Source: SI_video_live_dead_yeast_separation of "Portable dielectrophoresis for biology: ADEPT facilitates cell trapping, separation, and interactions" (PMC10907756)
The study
The authors built a compact signal generator that drives six microelectrodes independently, and test how cells in the zone between them respond to changes in signal frequency, amplitude and phase.

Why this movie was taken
It belongs to the viability experiments. Baker's yeast (Saccharomyces cerevisiae), a 1:1 mix of live and heat-killed cells (100 °C, 30 min) in low-conductivity DEP buffer, is filmed in transmitted light. Methylene blue stains dead cells blue; live cells stay transparent. The six dark shapes at the edges are gold electrodes, each labelled with its current phase; the zone they enclose is about 100 µm across. On-screen text gives the signal frequency (200 kHz or 4 MHz) and the authors' name for the setting; the phases are also changed. Grey circles mark cells the authors call settled. Scale bar 30 µm. Recorded at 10.21 frames/s; no clock is visible in the supplied frames, and playback speed is not given.

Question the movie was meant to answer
How do live and dead yeast move and position themselves when the frequency and phases of the electrode signals are changed?

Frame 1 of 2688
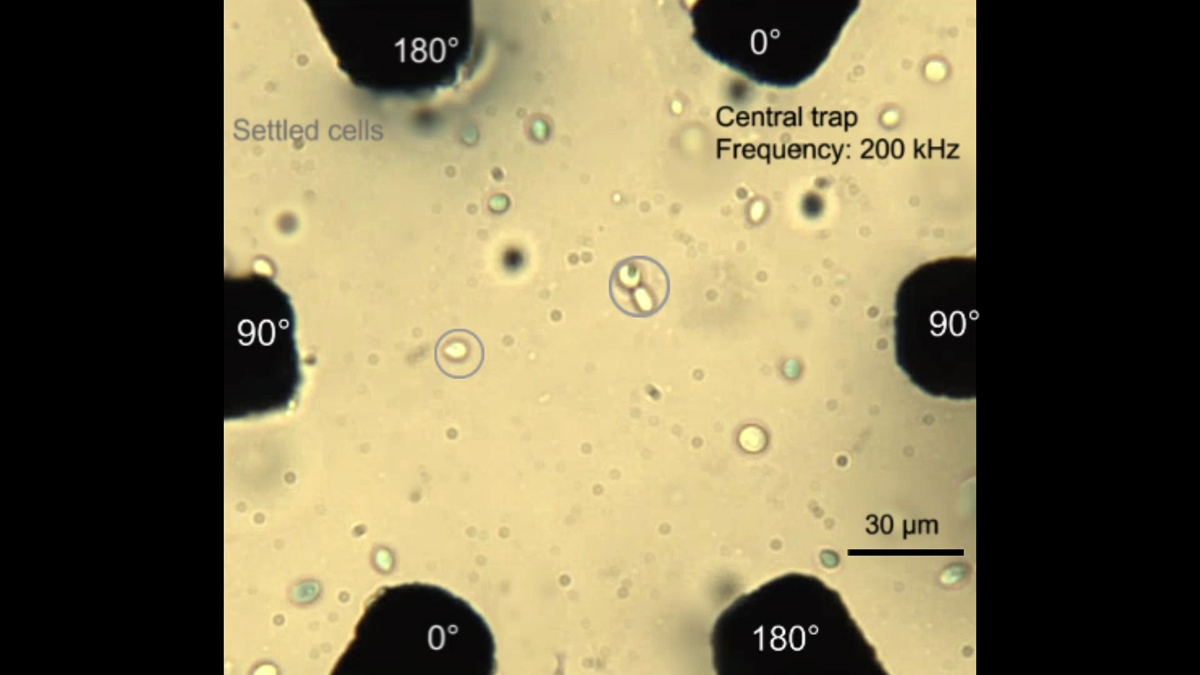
This is a suspension of single budding yeast cells whose electrical make-up depends on whether they are alive. A live cell's intact plasma membrane insulates an ion-rich cytoplasm, and its metabolism keeps methylene blue reduced or excluded. Heating makes the membrane leaky, so dead cells take up dye and lose ions to the low-conductivity buffer. In a non-uniform AC field, a cell that polarises more than the buffer is drawn to strong field near the electrodes (positive DEP), and one that polarises less is pushed to weak field (negative DEP). From other work, live yeast polarise strongly at megahertz frequencies, where current crosses the membrane capacitively; leaky dead cells respond differently. The movie tests whether frequency and phase exploit this.

At 200 kHz, opposite electrodes share a phase, so symmetry should leave a field minimum at the centre, where cells under negative DEP would gather. They have not yet: stained, dead cells and clear, presumably live ones lie scattered among and outside the electrodes, with no separation by viability. One large round clear cell sits off-centre inside the zone. The circled cells, including a touching pair, are marked as settled, so probably adhesion or friction with the floor will resist the field. A single frame cannot show whether forces are already acting.

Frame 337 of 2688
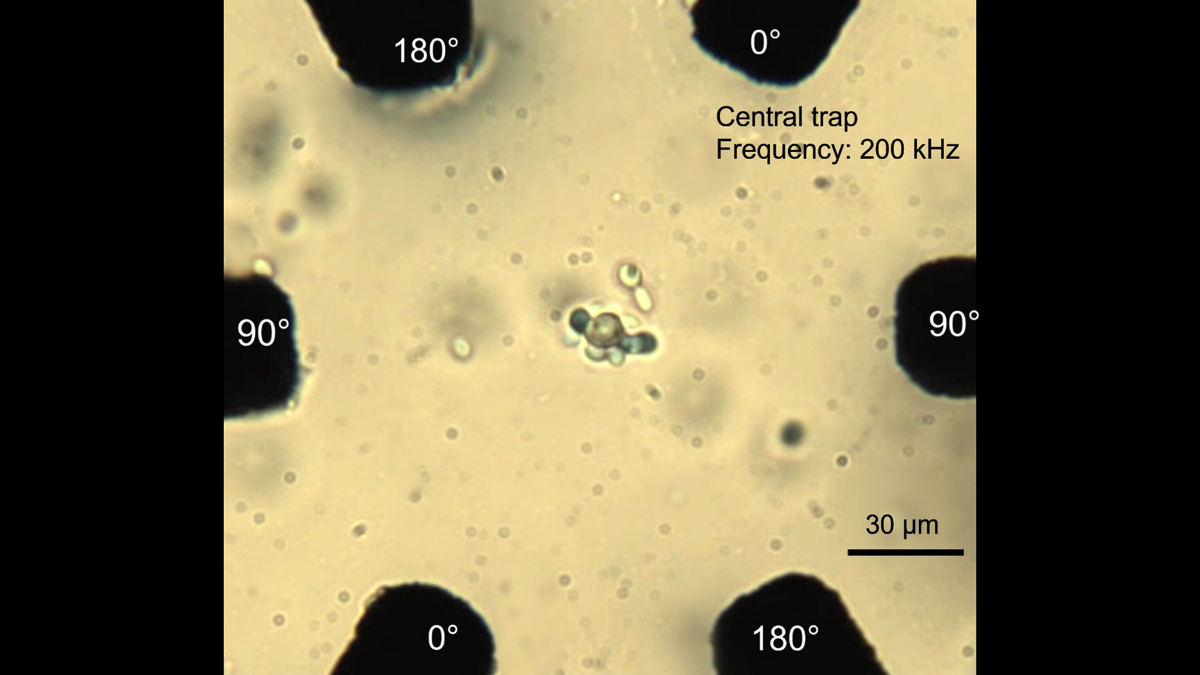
At 200 kHz the yeast now behave as if they polarise less than the buffer: negative DEP pushes them off the electrodes and into the central field minimum. Cells barely moved for about 8 s, then converged from several sides, as if the field had just come on. The large clear cell travelled nearly 50 µm inward, and a second large clear cell crossed over the settled pair from the far side to stack with it. Stained, dead cells and smaller clear cells packed around them into a compact cluster. Viability is not separating them here. Probably the live cell's membrane still blocks current at this frequency, while the dead cell has lost its conductive ions: different causes, same direction. Attraction between induced dipoles may help hold the cells together.

The settled pair and lone settled cell resist, probably by adhesion; one small clear cell touched the pair, then apparently slid on to the cluster. Not every dark cell is trapped. Of two out-of-focus dark cells that met beside the cluster, one joined it, while the other retreated about 20 µm toward the gap between the right 90° and lower 180° electrodes at about 2 µm/s. Flow, or a weaker trap at its height, probably carries it outward.

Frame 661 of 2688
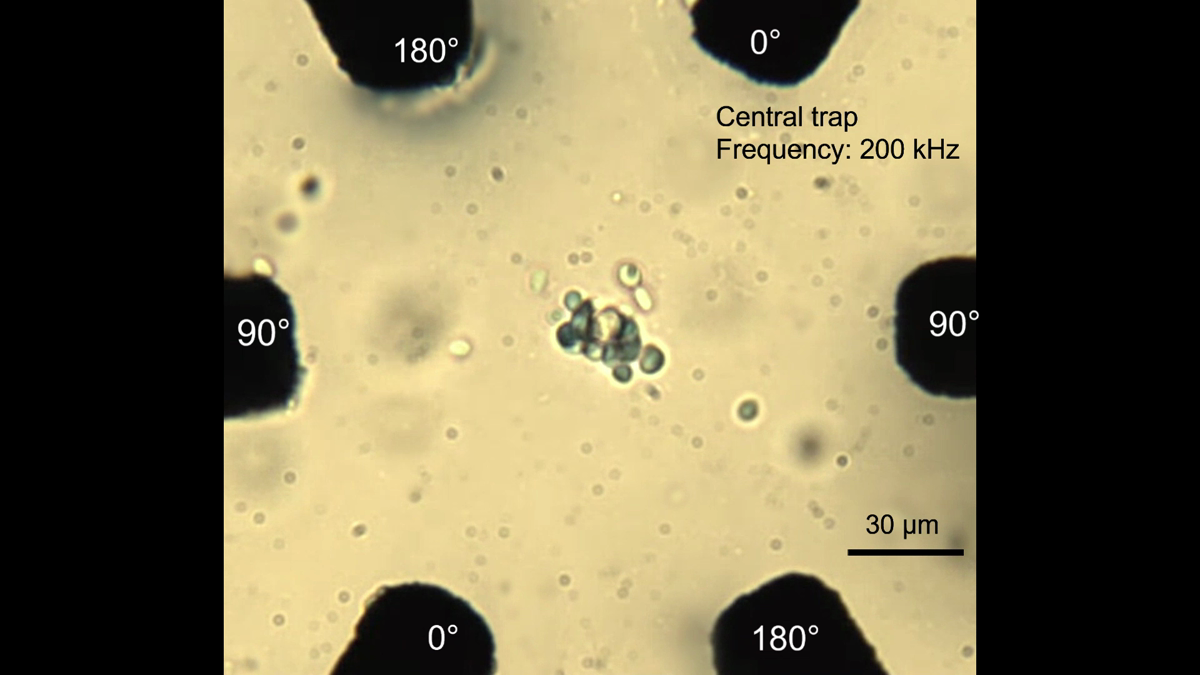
The central trap keeps recruiting yeast at unchanged 200 kHz, so the small cluster grows into a compact, probably multilayered aggregate. Most newcomers are stained, dead cells, with some paler ones, and they converge in two opposing streams, each through a gap between a 180° and a 90° electrode. Many arrive blurred and sharpen near the centre, so negative DEP, probably helped by sinking, brings them to the cells' level from another height.

Traffic also runs outward. The retreating dark cell keeps going at about 5 µm/s and leaves the zone past the right 90° electrode within about 8 s. A dark cell then slips out of the cluster's same side, moves about 20 µm outward, stalls, and apparently queues with incoming cells. Arrivals from opposite sides argue against simple one-way flow, and this in-and-out motion suggests that circulating flow competes with the trap at some heights.

Approaching cells slow and queue, as expected where the field gradient fades. The excess of dead arrivals may reflect local supply or stronger repulsion; it is not yet separation, because the large clear cells' central position in the cluster is still occupied by a clear cell. The settled pair holds, while the lone settled cell turns in place, probably tethered and reorienting in the field.

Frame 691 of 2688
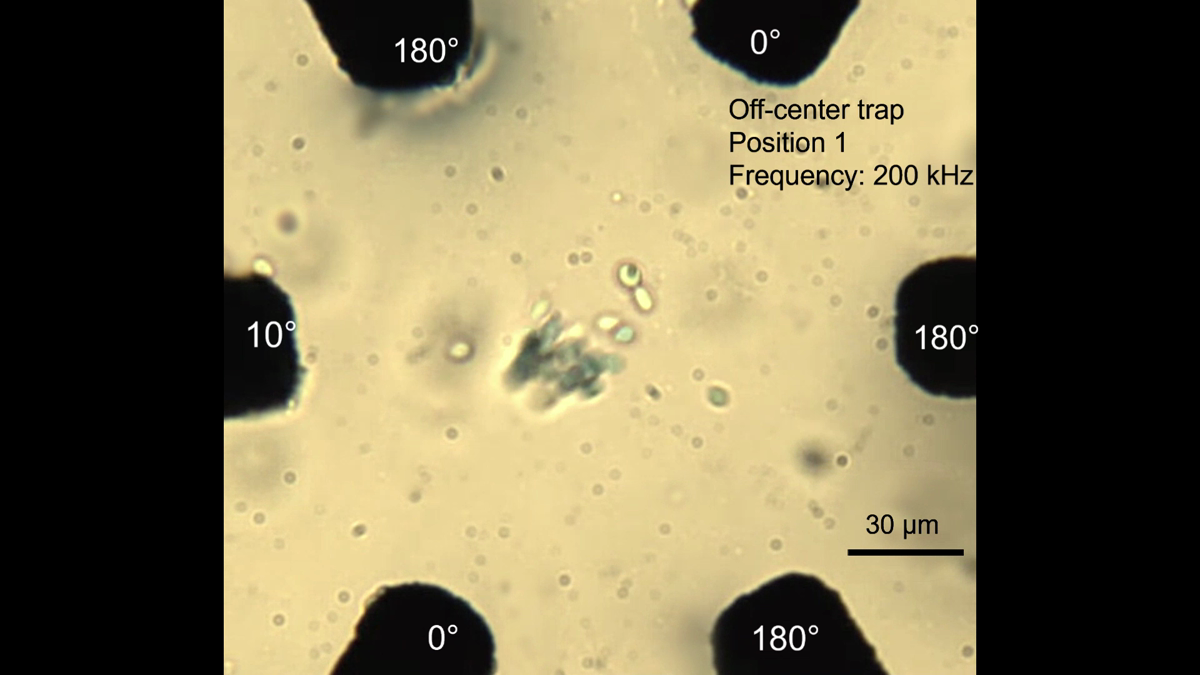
The yeast cluster leaves the centre because a phase change has moved its trap. Frequency is still 200 kHz, so the cells' polarisability should be unchanged. Shifting the two lateral electrodes to 10° and 180° breaks the symmetry, and the weak-field region probably moves toward the gap between the nearly in-phase 10° and lower 0° electrodes. The cluster holds still for about 2 s after the label changes, suggesting the signal switched later. Its centre then travels about 15 µm within a second and is still moving, consistent with negative DEP.

Its cells are smeared into parallel streaks along their path while the settled cells stay sharp, which is motion blur rather than chaining or tilting. Two pale or faintly stained cells trail, perhaps held by floor friction, and the settled pair stays.

Not every cell follows: a dark cell beside the 10° electrode moves toward the neighbouring upper 180° electrode, perhaps carried by flow or a local field. Live and dead cells are still not visibly sorted.

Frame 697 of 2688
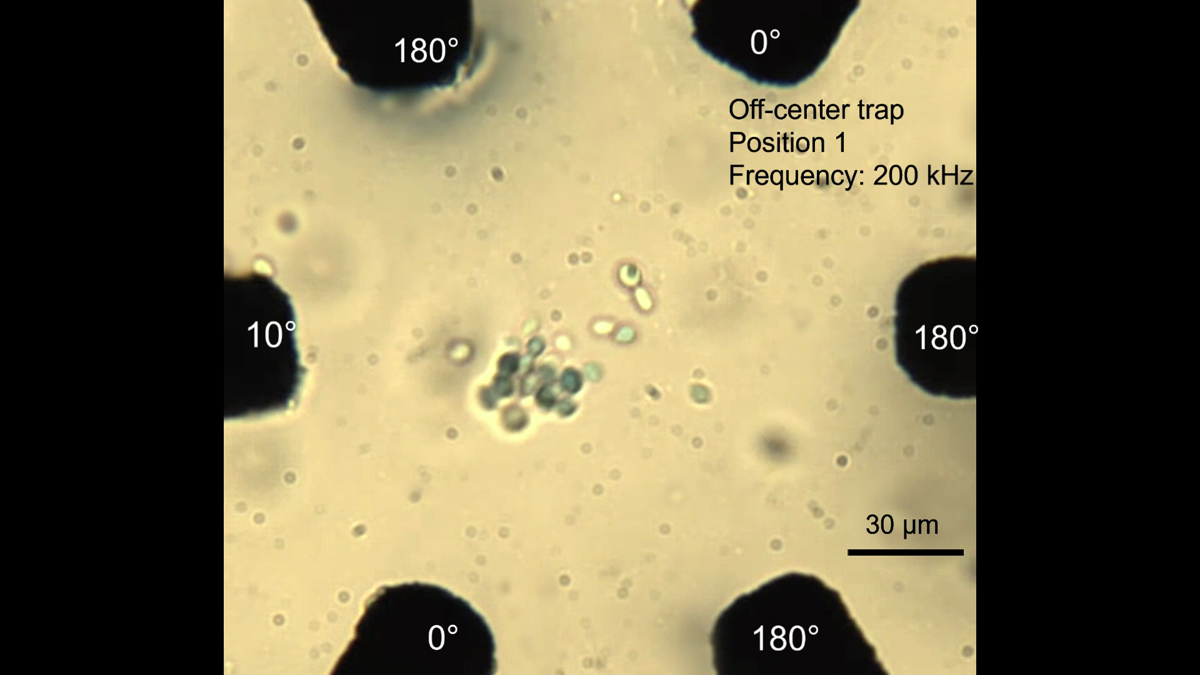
The yeast cluster reaches the region of the new field minimum. It shifts roughly 10 µm further toward the gap between the 10° and lower 0° electrodes, so that in about 1.5 s it has moved some 25 µm from the old centre, near 20 µm/s on average. The direction fits negative DEP toward the weak-field region predicted earlier. Repeated images make the speed within a few frames unreliable, so whether the cells brake gradually or stop abruptly cannot be judged.

The cells are again distinct and rounded, as expected now that they are moving more slowly, and they are spread more loosely than at the centre. Some stay soft-edged, as if at different heights.

Outside the cluster, an out-of-focus dark cell moves about 10 µm the same way and a stained cell about 5 µm. The settled pair does not move and the trailing couple scarcely does, probably held by adhesion. A large pale cell travels with stained ones, so the trap still does not sort by viability.

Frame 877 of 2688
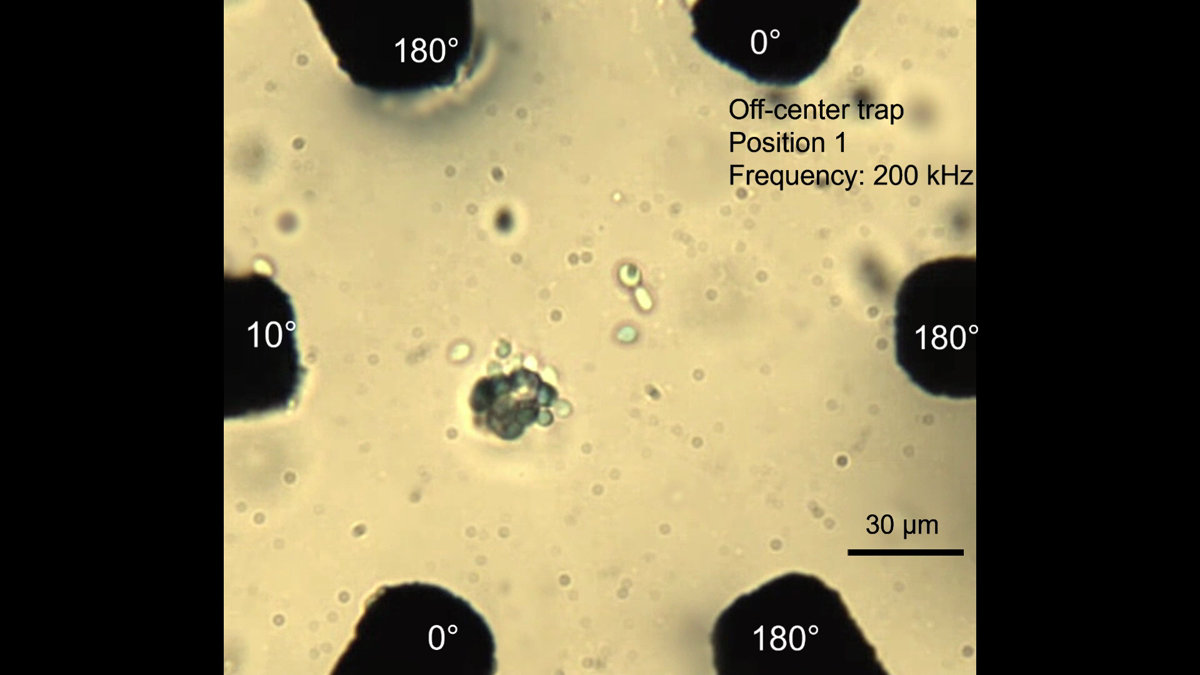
The displaced trap now works as the central one did: negative DEP holds the yeast at the new field minimum and keeps recruiting. Over about 18 s at unchanged settings, the loose cluster creeps a few micrometres further and tightens into a darker, probably multilayered aggregate. Stained, presumably dead cells join from opposite sides, some sharpening from out of focus. One dark cell from the far side slows from more than 15 µm/s to about 5 µm/s as it nears, as expected where the gradient weakens. Another sinks into focus beside the upper 180° electrode and creeps in, with a second following.

Within the trailing couple, the pale cell slides to the cluster while its stained partner stays, so adhesion seems to vary between cells. Several pale cells line the rim facing the old centre, and one clear cell rests about 10 µm short. That could mean weaker repulsion of live cells, or just floor friction; it is not clear sorting.

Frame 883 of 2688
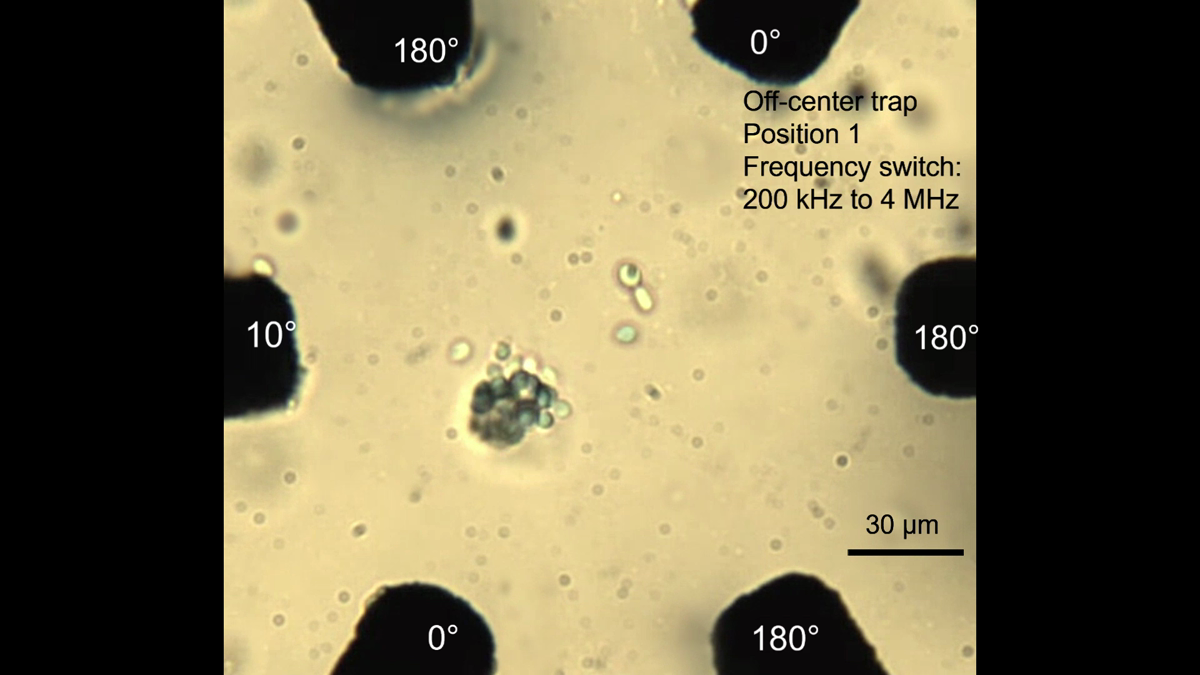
The yeast stay trapped, but the aggregate rearranges just as the switch to 4 MHz is announced. Within about 0.6 s its cells shift against each other: the side facing the old centre resolves into distinct round, stained cells, while the far side blurs and bulges outward by about 2 µm. The changing field has probably altered the balance of forces and dipole attractions that stacked the cells, though ordinary resettling at 200 kHz could look similar.

No pale, presumably live cell visibly leaves. Those on the rim and the one just outside keep their places, so the strong attraction to electrodes expected of live yeast at 4 MHz is not yet evident. The signal may lag the label, or neighbours and adhesion may hold them. The dark outlying cell moves another 2–3 µm toward the cluster, so it is still driven inward, either by continuing 200 kHz or because, as a probable dead cell, it remains in negative DEP at 4 MHz. The settled pair is unmoved.

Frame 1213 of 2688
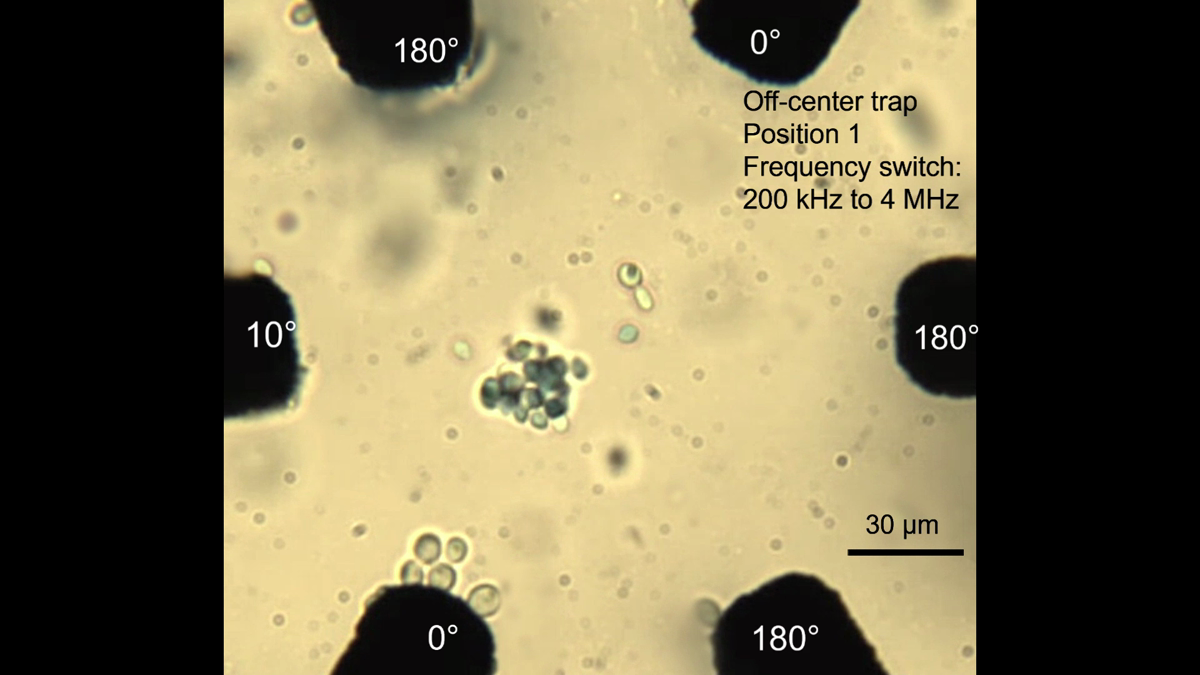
Live and dead yeast now separate, as expected if 4 MHz reverses the force on live cells only. Current probably crosses their membranes capacitively and exposes ion-rich cytoplasm, so they polarise more than the buffer and move to strong field. Clear cells peel off the side of the aggregate facing the lower 0° electrode and streak across the 20 µm gap within about a second. Two sit on its edge after about 2 s, four by 4 s and a fifth by 6 s, and all stay; another is on the lower 180° electrode by about 16 s. The earlier bulge faced the same way, so it was probably these cells starting to leave.

Most stained cells remain under negative DEP, having probably lost their ions. They spread into a flatter, mostly dead cluster, and the dark outlier reaches its rim at about 2 µm/s. One blurred dark cell instead drifts some 35 µm outward from the cluster at about 4 µm/s, perhaps carried by flow. Separation is incomplete: a few pale cells stay on the rim, and the lone clear cell, marked settled, holds, favouring adhesion over weaker repulsion. Late on, the cluster loosens and shifts about 7 µm toward the old centre in about 1.5 s, for unclear reasons.

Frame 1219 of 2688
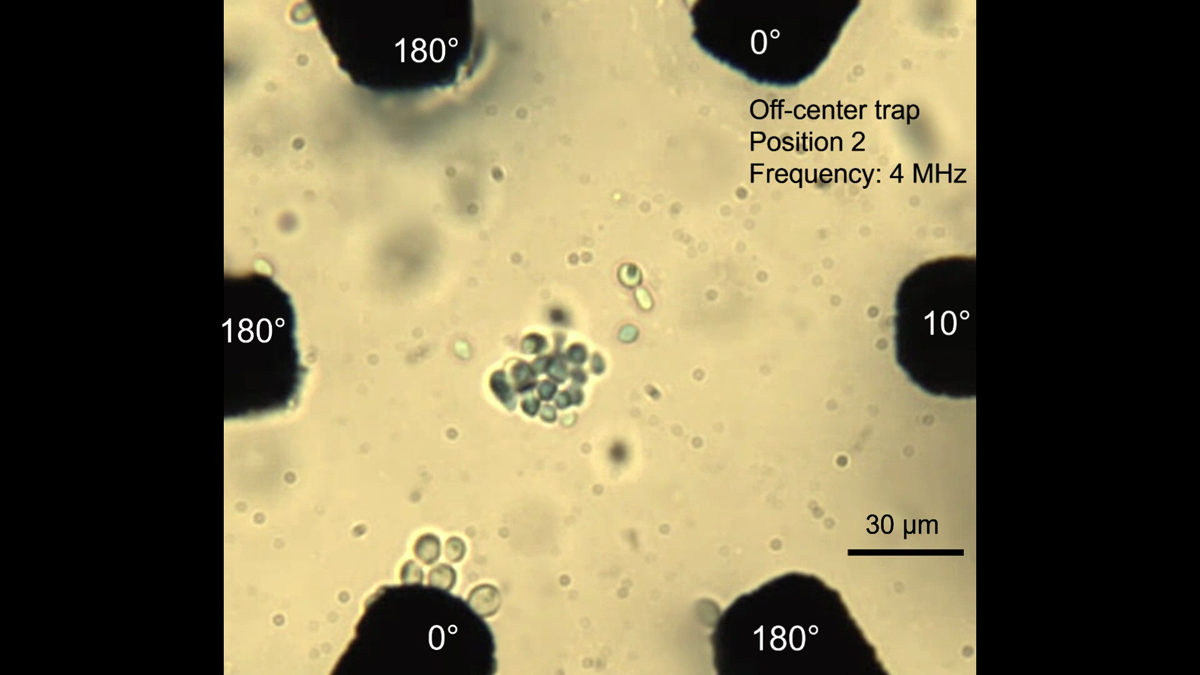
The mostly dead cluster has left its trap because the field minimum has moved again. The frequency is still 4 MHz, but the lateral electrodes have swapped phases, which turns the earlier pattern half a turn. The weak-field region should now lie across the old centre, toward the gap between the 10° and upper 0° electrodes. Stained cells head roughly that way, covering about 4–5 µm in 0.6 s at the leading side but only about 2 µm at the trailing lower rim. The cluster therefore spreads and its cells become distinct, perhaps because they feel different forces or floor friction. Out-of-focus dark cells nearby also shift a few micrometres.

The cluster was already moving before the label changed, so its unexplained late shift was probably the start of this phase switch.

Clear cells stay at the 0° and 180° electrode edges, consistent with positive DEP, though adhesion could also hold them. At least one pale cell still travels with the cluster, so sorting remains incomplete. The settled cells do not move.

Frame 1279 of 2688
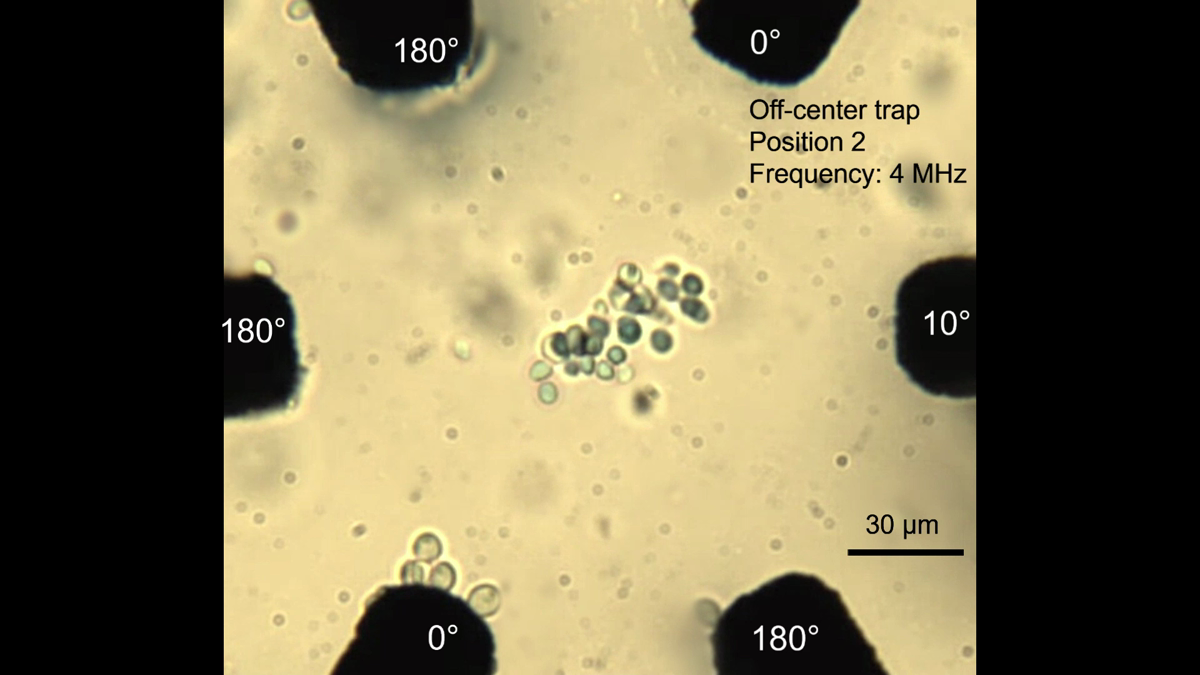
Negative DEP carries the stained, presumably dead yeast past the old centre toward the gap between the 10° and upper 0° electrodes, supporting the predicted position of the new field minimum. In about 6 s, leading cells travel roughly 30 µm at 5 µm/s while rear ones cover about 18 µm, stretching the cluster into a loose band; both slow slightly late on. This is far slower than the move at about 20 µm/s at 200 kHz, probably because the repulsion is weaker at 4 MHz, from lower drive voltage or dead cells polarising more like the buffer.

Blurred cells on the far side follow at about 4 µm/s. The settled cells obstruct little: moving cells overlap them, probably passing at another height. One faintly stained cell drops off the rear and stops, presumably adhering.

Clear cells stay at the electrodes, though at the lower 0° electrode one slides behind its neighbour, perhaps by dipole attraction. A few pale cells still travel with the dead.

